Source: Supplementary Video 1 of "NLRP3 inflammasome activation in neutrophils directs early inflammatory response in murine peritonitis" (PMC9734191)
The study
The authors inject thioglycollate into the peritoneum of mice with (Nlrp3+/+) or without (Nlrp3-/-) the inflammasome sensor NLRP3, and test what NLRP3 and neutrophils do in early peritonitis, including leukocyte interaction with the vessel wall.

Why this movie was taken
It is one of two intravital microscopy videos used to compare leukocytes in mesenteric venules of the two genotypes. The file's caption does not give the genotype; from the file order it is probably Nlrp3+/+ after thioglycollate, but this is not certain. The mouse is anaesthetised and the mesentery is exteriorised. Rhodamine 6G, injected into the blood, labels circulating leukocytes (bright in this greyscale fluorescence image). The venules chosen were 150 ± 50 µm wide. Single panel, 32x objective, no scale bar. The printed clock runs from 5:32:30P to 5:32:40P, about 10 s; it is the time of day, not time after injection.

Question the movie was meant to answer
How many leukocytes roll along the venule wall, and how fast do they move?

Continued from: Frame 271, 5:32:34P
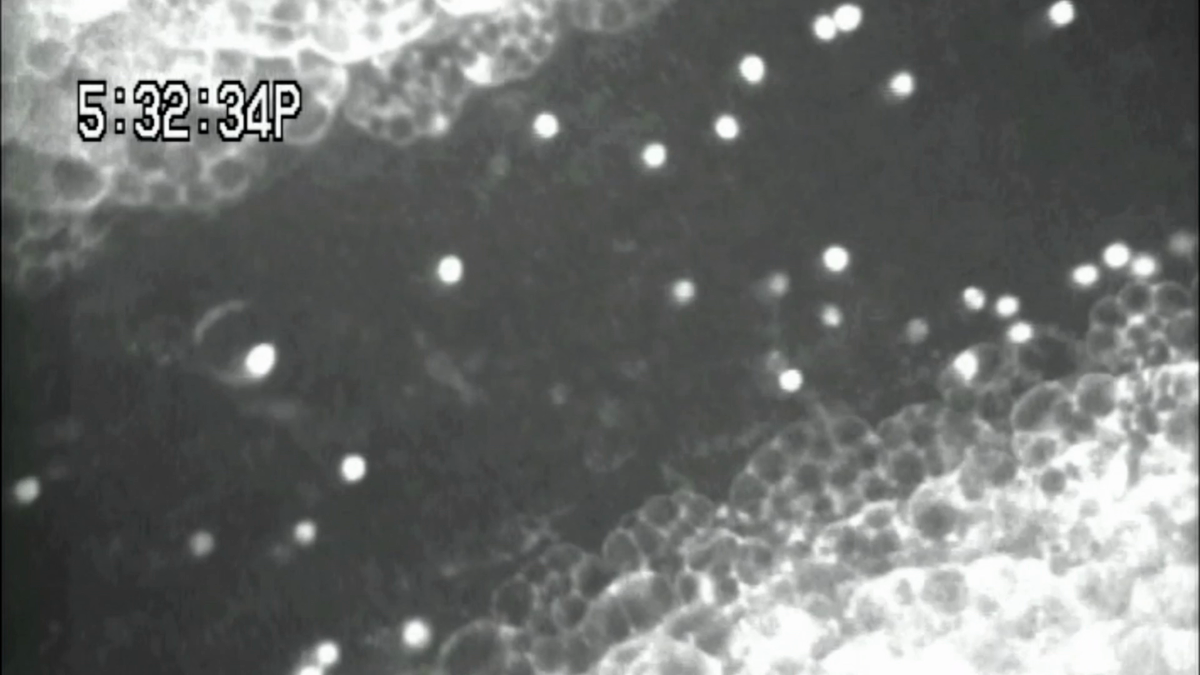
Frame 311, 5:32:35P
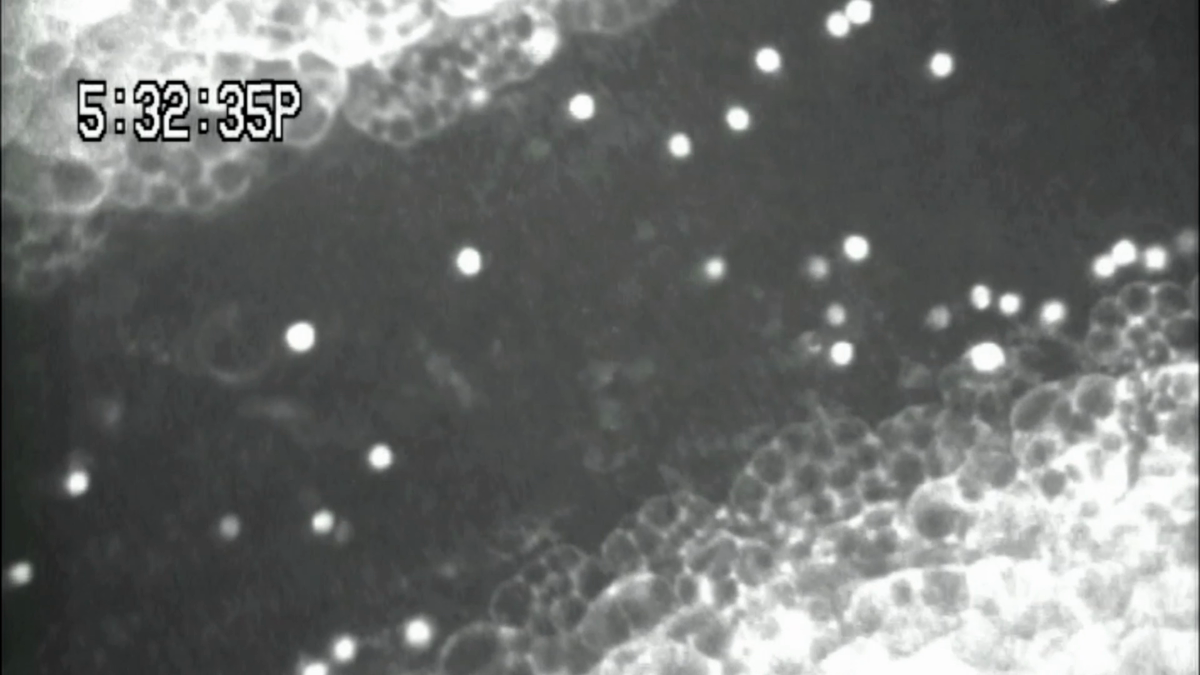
The wall is braking individual leukocytes to very different degrees, with steady rolling and no abrupt escapes this time. Near the lower fat, one bright cell glides more than two diameters and draws up beside the small dim mid-vessel cell, which shifts only about a quarter. That creep favours slow rolling over arrest for the dim cell. Farther downstream, another leukocyte moves ahead of two small neighbours that barely advance. Several of the slowest cells look small; smaller cells feel less drag and might be easier to hold, but focus and brightness also alter apparent size.

Far upstream near the lower fat, a bright leukocyte moves hardly a tenth of a diameter while neighbours roll past one, making it the best current candidate for firm adhesion, though the pause is brief.

Beneath the upper fat, two bright patches now move downstream, suggesting at least two hidden rolling cells. The faint upstream ring dims once its leukocyte rolls on, supporting refraction. A new leukocyte enters upstream.

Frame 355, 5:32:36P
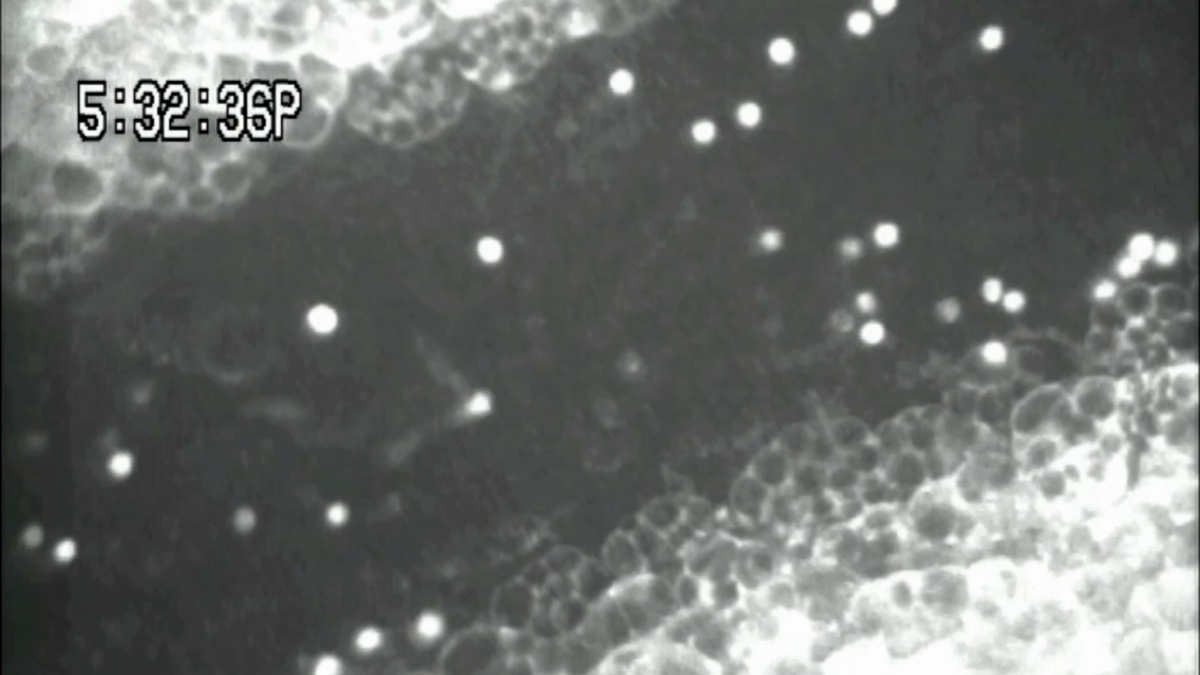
One upstream leukocyte shows how suddenly a slow roller can come loose: it barely creeps, then leaps about four diameters as a smear late in the interval, probably because its last selectin tethers failed. Recapture is not yet visible. Faint strands beside it brighten as it passes, probably scattering its light.

The small dim mid-vessel cell that had hardly moved now appears to advance just over one diameter, in step with its bright neighbour, which argues against stable arrest. The adhesion candidate beside the upstream lower fat also moves nearly half a diameter, so slow rolling is likelier there too. Other neighbours remain uneven: downstream, one cell covers over two diameters while a nearby one moves only a quarter.

At the lower border, the cell enlarged over a droplet shrinks as it creeps on, again supporting refraction. A dim, blurred mid-vessel cell becomes easier to see. It can be followed back as a faint roller along the same lane and advances about one and a third diameters here, so it has probably come into focus and is not a new capture from the stream.

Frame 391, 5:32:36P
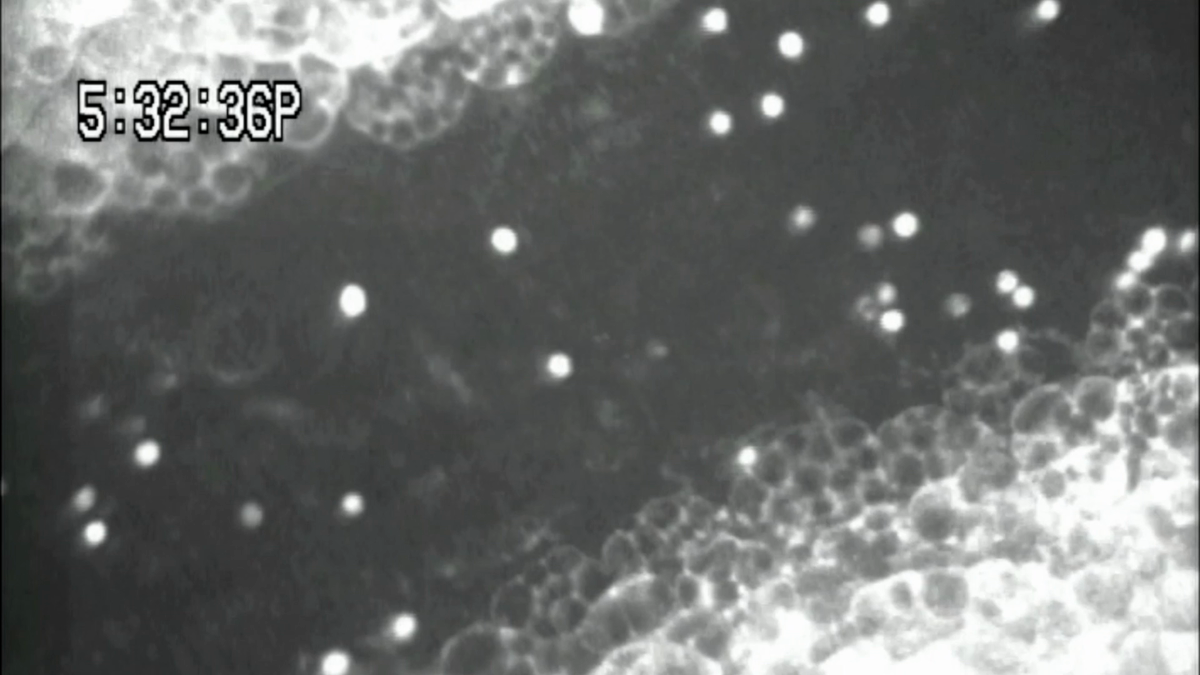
Two leukocytes show that losing hold of the wall need not mean a lasting return to the stream. The cell that had just leapt is recaptured: it runs nearly four diameters in all, fastest early at more than ten diameters per second, then drops to about a third of that pace and rounds up, so it is rolling again. The strands it passed fade, as expected if they had only scattered its light.

A second leukocyte beside the lower fat smears out and disappears; about a tenth of a second later a round cell appears some fourteen diameters downstream at the fat edge and rolls on. Timing and direction suggest one cell whose tethers failed and then re-formed, but a hidden cell emerging from beneath fat could look the same.

Near the upper fat, another cell creeps, jumps, and then keeps rolling faster than before, perhaps with fewer bonds. The dim mid-vessel cell advances over one diameter, a steady roller. Most others still cover a quarter to one and a half diameters, and no followed cell arrests.

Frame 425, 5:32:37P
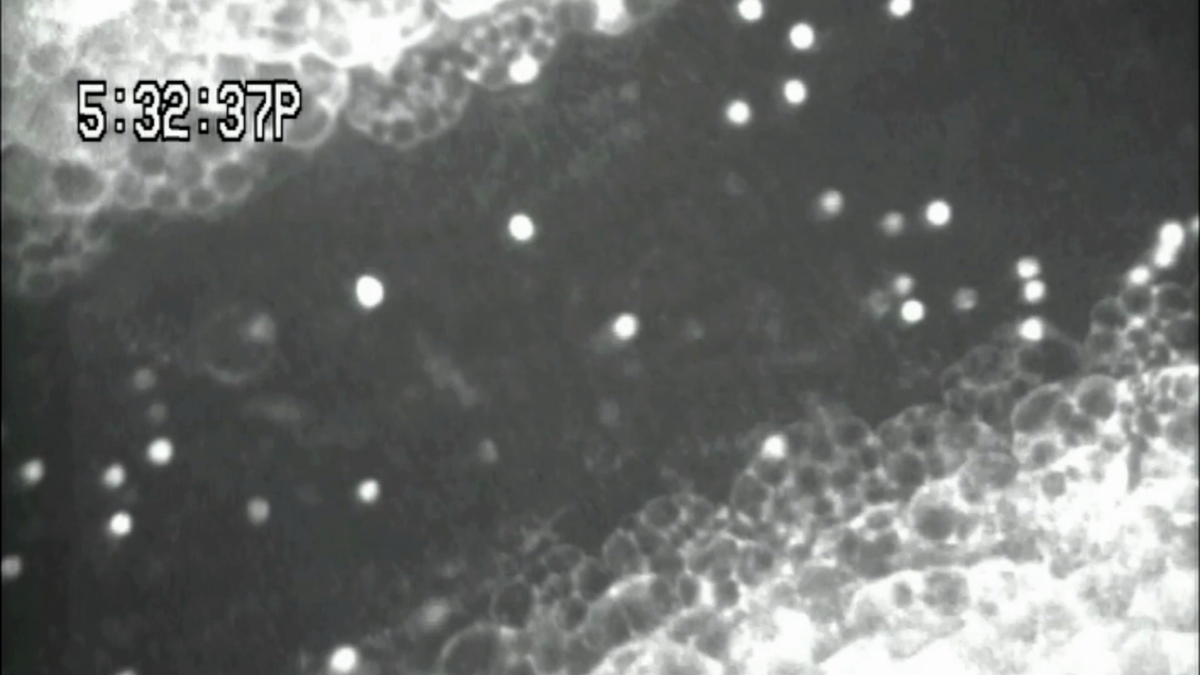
Rolling still dominates, but the mid-vessel leukocyte that was recaptured is slipping again. It rolls at about four diameters per second at first, climbs to about eight with a trailing smear, then eases slightly, covering over three diameters without a full escape. A gradual rise in speed suggests it is probably held by fewer selectin bonds at a time, not freed by one sudden failure; it is still faster at the end than at the start.

Beside the upstream lower fat, a bright leukocyte rolls over one diameter, then blurs and dims at the very end while its neighbour moves about half. It may be losing its tethers, though leaving focus could look similar.

A dim cell appears to pass the faint upstream ring, which brightens again around it, further supporting refraction. Dim cells like this may roll on another depth of the wall.

Near the lower fat downstream, three leukocytes draw into line as two catch up with a slower one, so neighbours still differ. More enter upstream, and no clearly followed cell arrests.

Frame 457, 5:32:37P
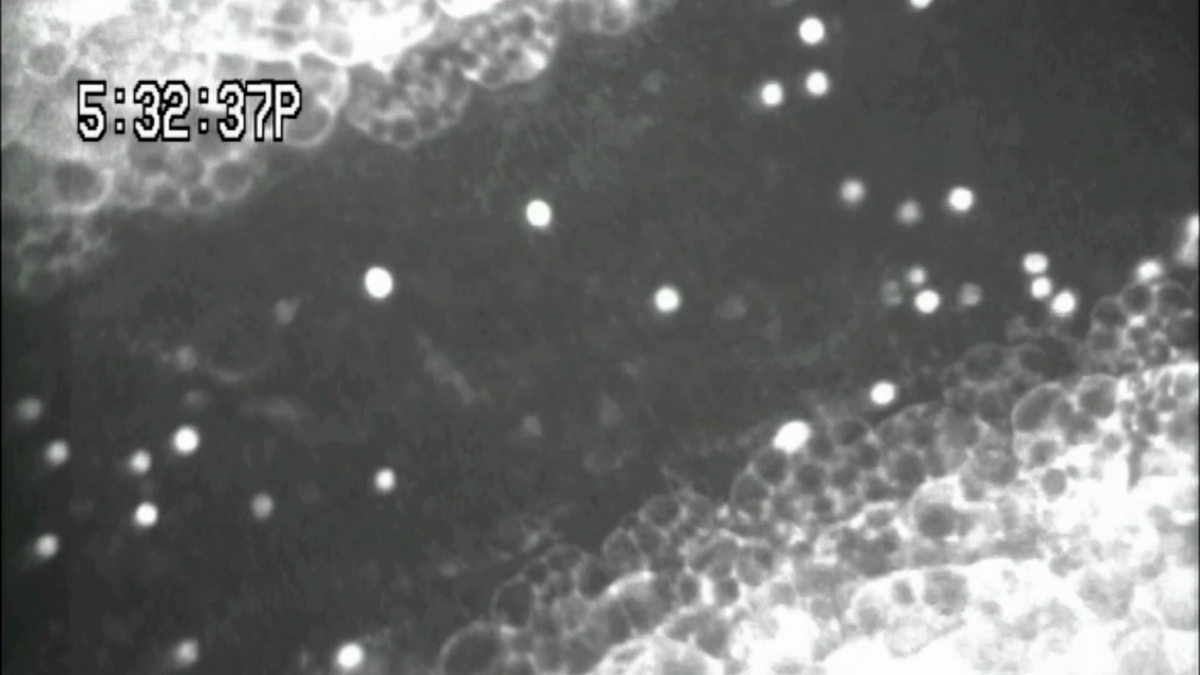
A leukocyte that seemed to be losing its tethers beside the upstream lower fat probably did let go and was caught farther along the wall. The dim, blurred cell vanishes early, and moments later a bright cell appears about eighteen diameters downstream at the fat edge. It creeps, jumps nearly two diameters with a faint smear, then slows again, as expected if its new selectin bonds were still unstable. A hidden cell emerging from beneath fat remains possible. Just behind it, a slow roller brightens and enlarges over a droplet, again likely refraction.

The mid-vessel leukocyte that had been slipping now stays round and covers about two diameters fairly steadily, so tethering is braking it again. In the lined-up trio downstream, the cell nearest the fat gains nearly two diameters while its partners move about a third.

Several dim upstream cells advance one to two diameters, in keeping with rolling at another depth. Leukocytes keep entering, and no clearly followed cell arrests.

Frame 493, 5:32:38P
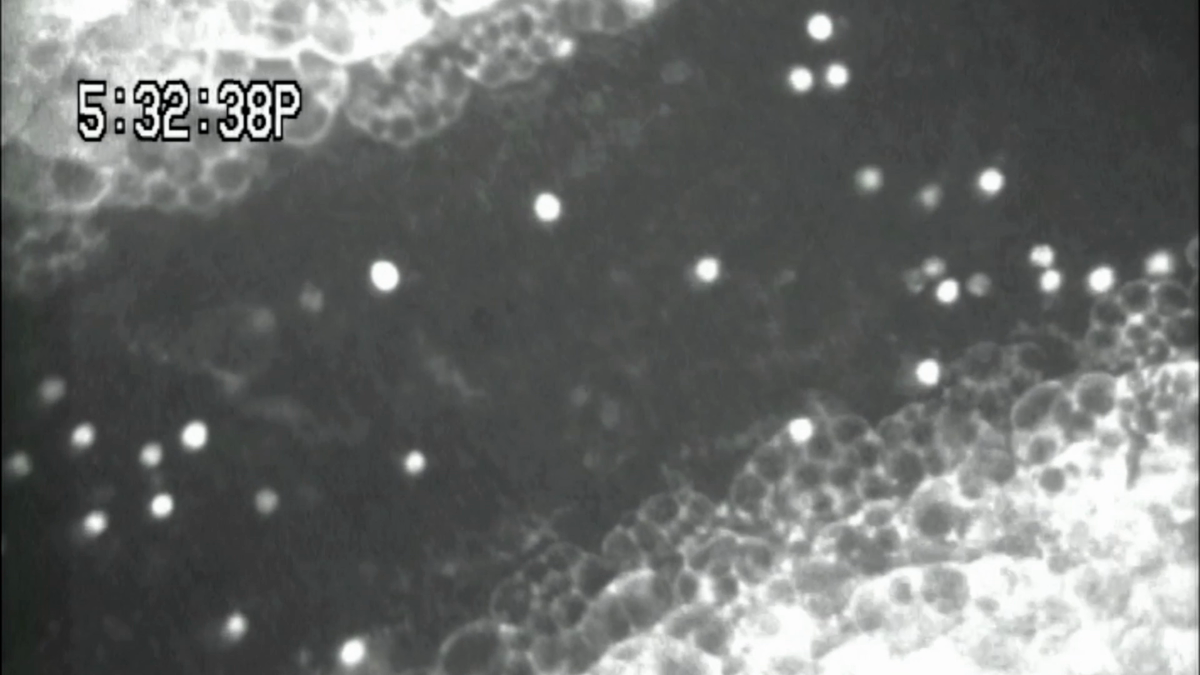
Selectin-type bonds are braking several leukocytes after short slips, so this interval shows more recapture than escape. In the lined-up downstream trio, the cell nearest the fat smears early, covers nearly two diameters and then slows to a round outline, while its two partners move about half. A cell upstream near the lower fat creeps, jumps in a brief smear and then slows almost to its neighbours' pace.

Late in the interval, many cells in different parts of the vessel slow at nearly the same time. Individual bonds break independently, so a shared slowing points to a shared cause, perhaps a dip in blood flow.

The leukocyte probably caught at the fat edge last time now rolls about two diameters. Its new tethers hold without arresting it. The mid-vessel cell that had been slipping does much the same, so fast but controlled rolling persists.

The slow roller enlarged over a droplet shrinks to ordinary size as it moves off, again supporting refraction. Another leukocyte enters upstream. Even the slowest, near the upstream lower fat, shifts slightly, so brief adhesion is possible but not shown.

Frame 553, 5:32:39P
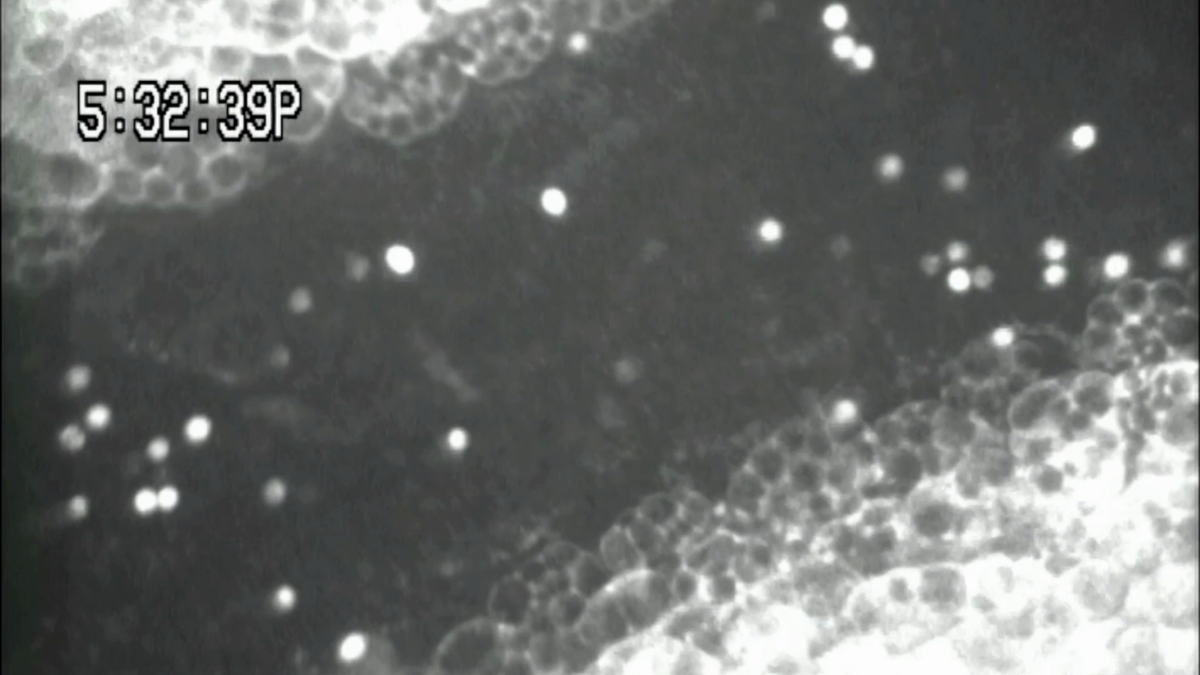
Most leukocytes now roll more slowly than a second or two earlier, whether upstream or downstream: 21 of 25 cells followed throughout have slowed, and their median pace falls from about 1.7 to 1.0 diameters per second. So many cells slowing together suggests a shared dip in wall shear, perhaps from breathing or gut movement, since the fat also shifts slightly here. Flow itself is not labelled, so this is a guess.

Slips continue on top of this. A bright downstream mid-vessel leukocyte surges with a smear, then slows to roughly two-thirds of that pace, covering over four diameters in all. The brighter of the two lower-fat cells creeps and surges over about three and a half, dimming over a droplet. Just behind it, the cell once enlarged over a droplet advances in two short jumps. All fit partial loss and renewal of selectin tethers.

Upstream near the lower fat, one leukocyte travels about two diameters and draws up against a partner that moves about half. Such contacts could pass for clustering, but unequal rolling speeds produce them here. The slowest cell, beside the upstream lower fat, shifts about a quarter diameter: it is still the best adhesion candidate, unproven. New cells keep arriving.

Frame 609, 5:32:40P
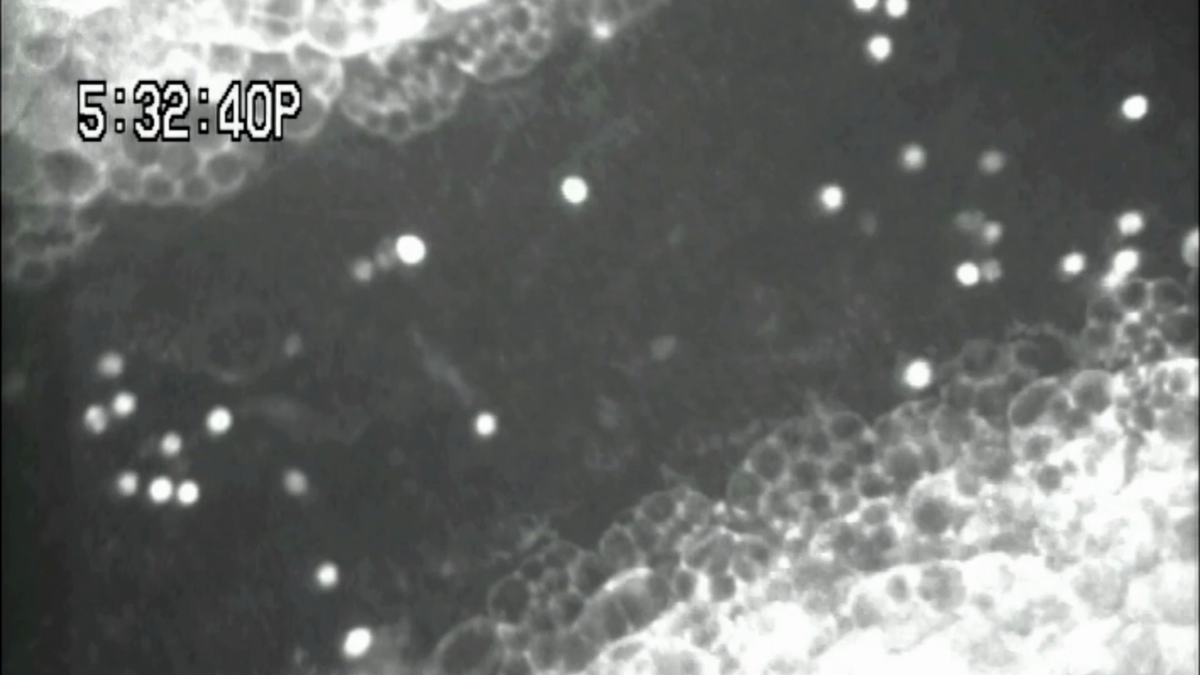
Slips and recaptures continue to the end of the clip, again without a clear arrest. Several of the slowest cells, upstream and downstream, pick up from under half to about one diameter per second, so the shared slowing is partly reversing and was not the start of arrest.

In the side-by-side pair near the downstream lower fat, one leukocyte creeps, jumps about two diameters late and then slows almost at once, while its partner covers about one. Its tethers probably failed and re-formed. A brighter cell along that fat edge also surges late; after about five diameters it slows beside a slower roller, so this contact is a catch-up and need not be adhesion between leukocytes.

In the upper trio, one leukocyte leaps past its partners early and then slows. The cell leaving the lower droplets jumps early too, then rolls fast but under control, over three diameters in all.

The slowest cell, beside the upstream lower fat, still creeps about a quarter diameter, favouring very slow rolling over arrest. Over these ten seconds the movie shows abundant, uneven rolling, but without a labelled comparison it cannot show what NLRP3 contributes.

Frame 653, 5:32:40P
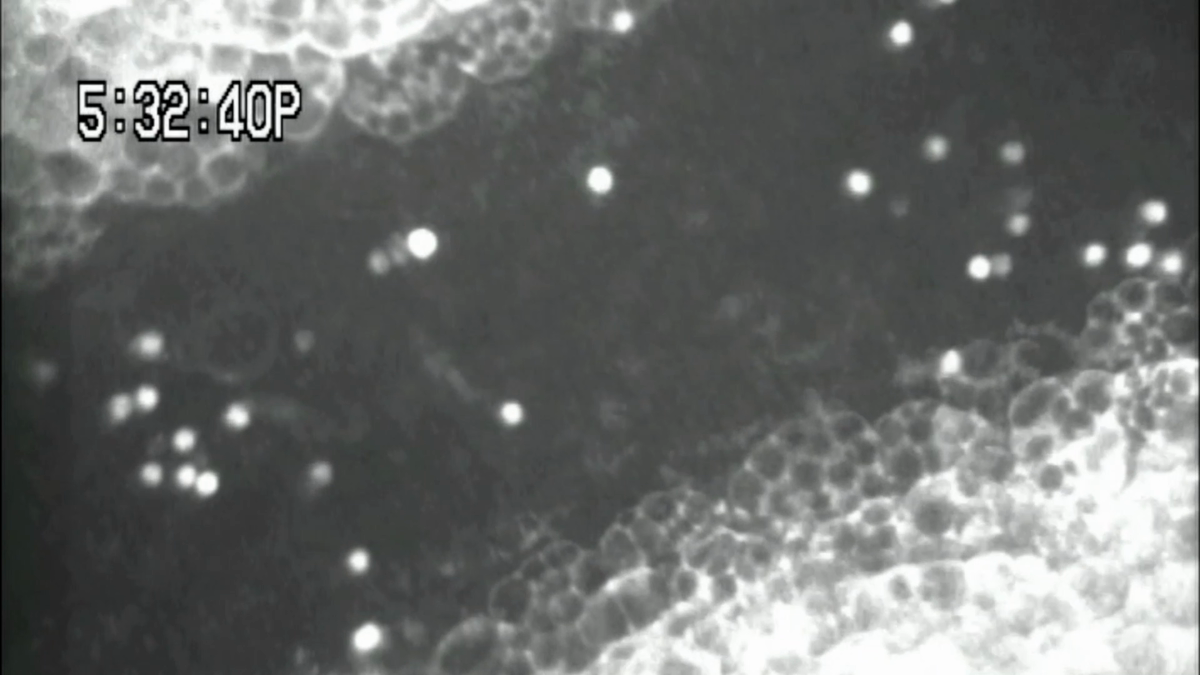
The wall loses one leukocyte and brakes another along the downstream lower fat. The downstream upper leukocyte, round at first, smears, dims and is gone within a fraction of a second. Its tethers probably failed near the edge of the view, so recapture cannot be judged, although leaving focus could look similar.

At the fat edge, what looked like one cell with a tail resolves into two leukocytes. The one behind slips past along the border, covering about two and a half diameters, fastest early, then slows ahead of its partner, which moves only half a diameter. This separation supports reading such contacts as catch-ups, not adhesion between leukocytes.

A dim cell nearby speeds up gradually and fades, perhaps at another depth. In the upstream cluster, neighbours still gain on each other, covering half to one and a half diameters. Beside the lower fat there, the slowest cell advances about a third, again slow rolling rather than arrest. Another dim cell enters upstream, so supply continues.

